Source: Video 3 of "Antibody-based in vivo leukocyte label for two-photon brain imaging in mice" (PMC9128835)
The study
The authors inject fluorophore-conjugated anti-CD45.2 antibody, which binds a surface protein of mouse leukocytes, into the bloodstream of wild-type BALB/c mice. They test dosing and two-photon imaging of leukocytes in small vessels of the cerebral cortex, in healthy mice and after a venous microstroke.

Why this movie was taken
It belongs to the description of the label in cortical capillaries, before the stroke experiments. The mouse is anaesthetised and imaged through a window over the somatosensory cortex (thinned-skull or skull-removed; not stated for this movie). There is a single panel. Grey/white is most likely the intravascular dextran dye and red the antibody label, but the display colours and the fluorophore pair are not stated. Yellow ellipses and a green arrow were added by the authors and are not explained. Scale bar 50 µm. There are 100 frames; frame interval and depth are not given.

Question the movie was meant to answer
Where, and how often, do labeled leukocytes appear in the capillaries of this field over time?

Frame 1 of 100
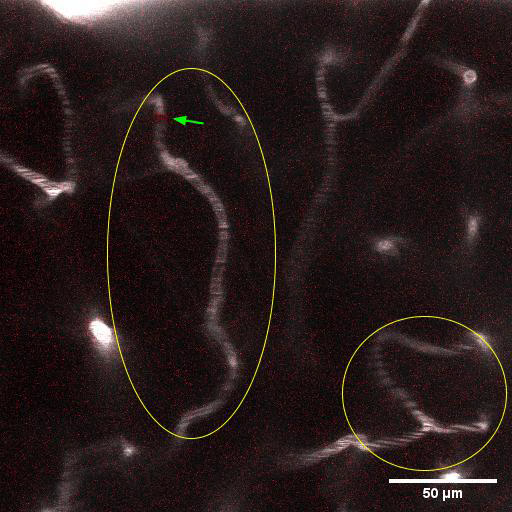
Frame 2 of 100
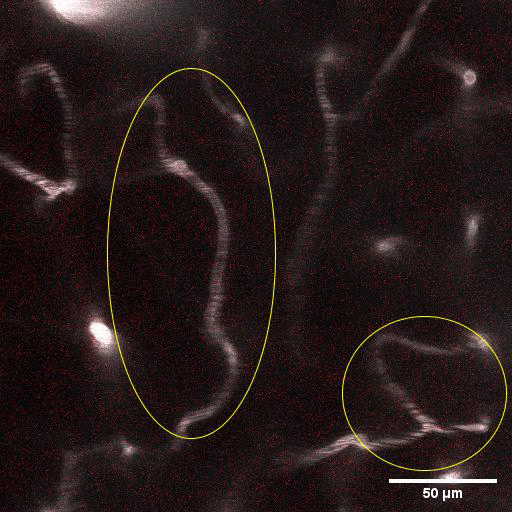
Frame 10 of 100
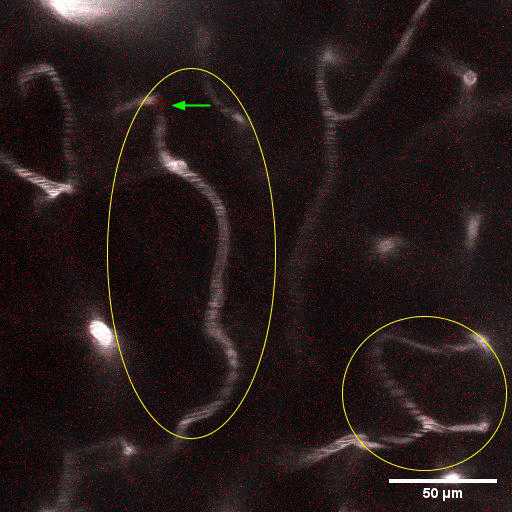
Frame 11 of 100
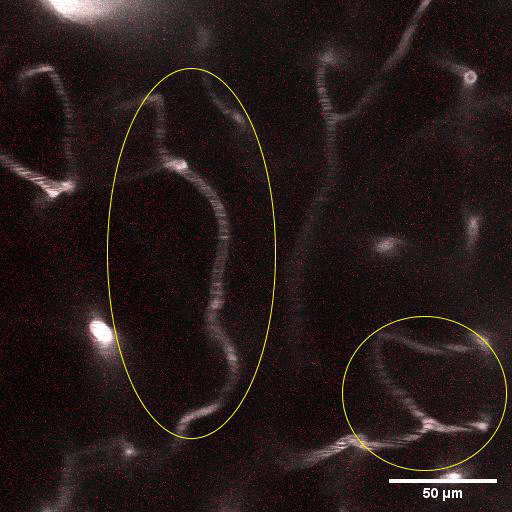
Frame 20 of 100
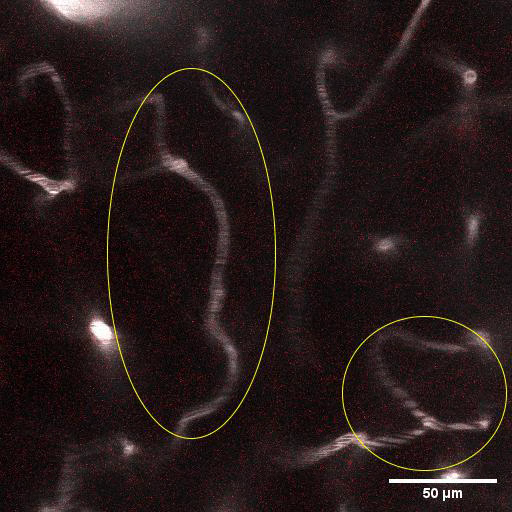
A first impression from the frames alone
The two limbs may converge on the side-branch junction, making the faint branch an outlet rather than a minor offshoot. Seen: labelled cells beyond the junction are flattened to about 2-3 µm (frames 12, 54, 82, 86), while those in the upper limb or bend are mostly 4-9 µm (frames 1, 10, 58, 85, 86). Plasma pockets lie on the junction side of several cells beyond the junction (frames 4, 39, 83, 93, 96). In the upper limb, the plasma on the junction side also brightens when a cell sits at or beyond the bend (frames 6, 10, 43, 58, 85). A cell at the bend in frame 85 is followed by one about 10 µm nearer the junction in frame 86. At frames 63 and 80 the junction fills with bright plasma, and at 63 a diffuse antibody signal lies at the side-branch mouth. Inference: if plasma gaps run ahead of leukocytes, as in other capillaries, both limbs flow toward the junction and drain through the side branch. On a downward scan, upward-moving cells look thin, while downward-moving cells can look thicker. One geometry would then explain both band thickness and gap placement, without requiring slower flow in the upper limb. My earlier notes preferred continuous flow from the lower bend to the upper bend. The movie does not decide between them.

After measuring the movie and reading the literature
White cells clear red cells from one capillary
In one healthy mouse brain capillary, 8 of 9 frames showing a white blood cell in or past a short limb were among the ten in which that limb, back to a fork, was most filled with plasma in place of red cells; whether the fork splits or joins flow was not measured.

What decides the first reader's idea was not measured. No line scans, reversed scan, stated scan direction or z-stack exist, so flow direction at this junction is inferred. The one test of red-cell diversion that could be run, a change in the side branch, was not significant (p=0.054).

What is seen is as follows. In the lower limb, 13 of 13 leukocytes appear as thin bands; in 12 of 13 the plasma on the junction side is brighter than usual there (11 of 13 by more than 2 sd). The dark red-cell queue on the other side deepens towards the junction (rho 0.91), while the plasma gap does not do so reliably once local contrast is removed (p=0.09).

In the upper limb, a leukocyte was detected in or past the limb in 9 frames; in 8 of them the limb is among its ten brightest of 100 frames, filled with plasma from the bend to about the junction. Frame 79 has a cell and little filling. Frame 68, the brightest, and frame 82 have no detected cell there. The lower limb brightens slightly too (+0.043 vs +0.006, p=0.0001), as does one of five other vessels, so a small shared component exists. The large change is local.

The claimed thickness contrast is weak. The four thick bend cells lie where the vessel turns sideways. The straight upper limb has three cells, 2.2, 3.6 and 6.2 µm, and the thinnest (79) has plasma on the bend side.

Convergence also has a geometric difficulty: plasma below a cell is 'ahead' only if flow is slower than the scan, which should stretch bands (PMC6610068). Stripe tilt has the same sign in both limbs (-0.10), favouring continuous flow, but the lower bend reads +0.20, so curvature distorts the test. Coarser stripes in fill frames do not prove slowing: 13 of 90 other frames are as coarse.

I favour a diverging fork at about 55%, convergence 25%, reversed flow 13%, a vertical vessel 7%. The side branch as an outlet is plausible under the first two; antibody at its mouth (63) and bright plasma (80) fit, in one frame each.

The paper reports recurrent leukocyte flow and scan-distorted flowing cells, in no figure at this junction. The same group notes that large white cells briefly slow capillaries normally (PMC8833245). What is left as new is the plasma filling that ends at a fork, at one junction in one mouse.

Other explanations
(1) Convergence, as proposed, about 25%. For: a cell at or past the bend could push a plasma column ahead to the junction, and the column ends there. Against: same-sign stripe tilt in both limbs; fine stripes outside leukocyte frames; frame 79, the cell nearest the junction, has plasma on the bend side. Internal difficulty: plasma below a cell is 'ahead' in a top-down scan only if flow is slower than the scan, and bands must then be longer than the real cell (PMC6610068, Eq. 2); the 3 straight-limb bands are 2.2-6.2 µm, though a small slow lymphocyte could give the 6.2. (2) Reversed flow everywhere, about 13%: reversing scan and flow leaves the stripes unchanged; held off only by the assumption that plasma leads and by the usual scan direction. (3) A vertical vessel at the bright junction blob as main outlet or inlet, about 7%: untested, no z-stack. (4) Artefact of display or global brightness: rejected for the large upper-limb change, since four of five other vessels do not follow; a small shared component (large vessel +0.054, lower limb +0.043) remains. Bend geometry as the cause of the four thick bend cells: favoured.

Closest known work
Nearest: PMC8833245 (opened, passages), same group. It states that flow can be slowed for under 5 s by large white blood cells squeezing through a capillary, and that momentary stalls occur 'even in normal conditions'; these were excluded from its counts. Same: brief leukocyte effects on a healthy cortical capillary. Left as new: the spatial pattern, plasma filling of one limb that ends at a fork. PMC6610068 (opened): apparent red-cell size depends on scan speed and direction; same physics as the thin/thick argument, no leukocytes or forks. PMC6750893 (opened): red-cell velocities at divergent and convergent cortical bifurcations; no leukocyte passage in the passages seen. PMC8962364 (opened): leukocyte-linked stalled segments after pericyte loss, no plasma filling at a fork in the passages seen. PMC7571285 (abstract opening only): red-cell partitioning in artificial networks. Leukocytes leading plasma and trailing red-cell trains is established knowledge from memory, not checked here.

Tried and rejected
Diversion test in the side branch: no significant change (p=0.054). Gap strengthening towards the junction: lost after normalising for local contrast (p=0.09); withdrawn. Coarser stripes as proof of slowing: not specific; withdrawn. Parent limb unaffected: came out against (p=0.0001); withdrawn. Side-branch and beyond-bend tilt: along the vessel, uninformative. Tilt in single fill frames: too noisy (-0.25 to +1.2). Leukocyte band tilt near the junction: weakly negative (-0.12, -0.18, -0.06), small. Row noise: correlation at most 0.03. First tilt estimator favoured integer lags, replaced. Movie 2 cells: mostly brief and scattered, one stationary; no matching junction.

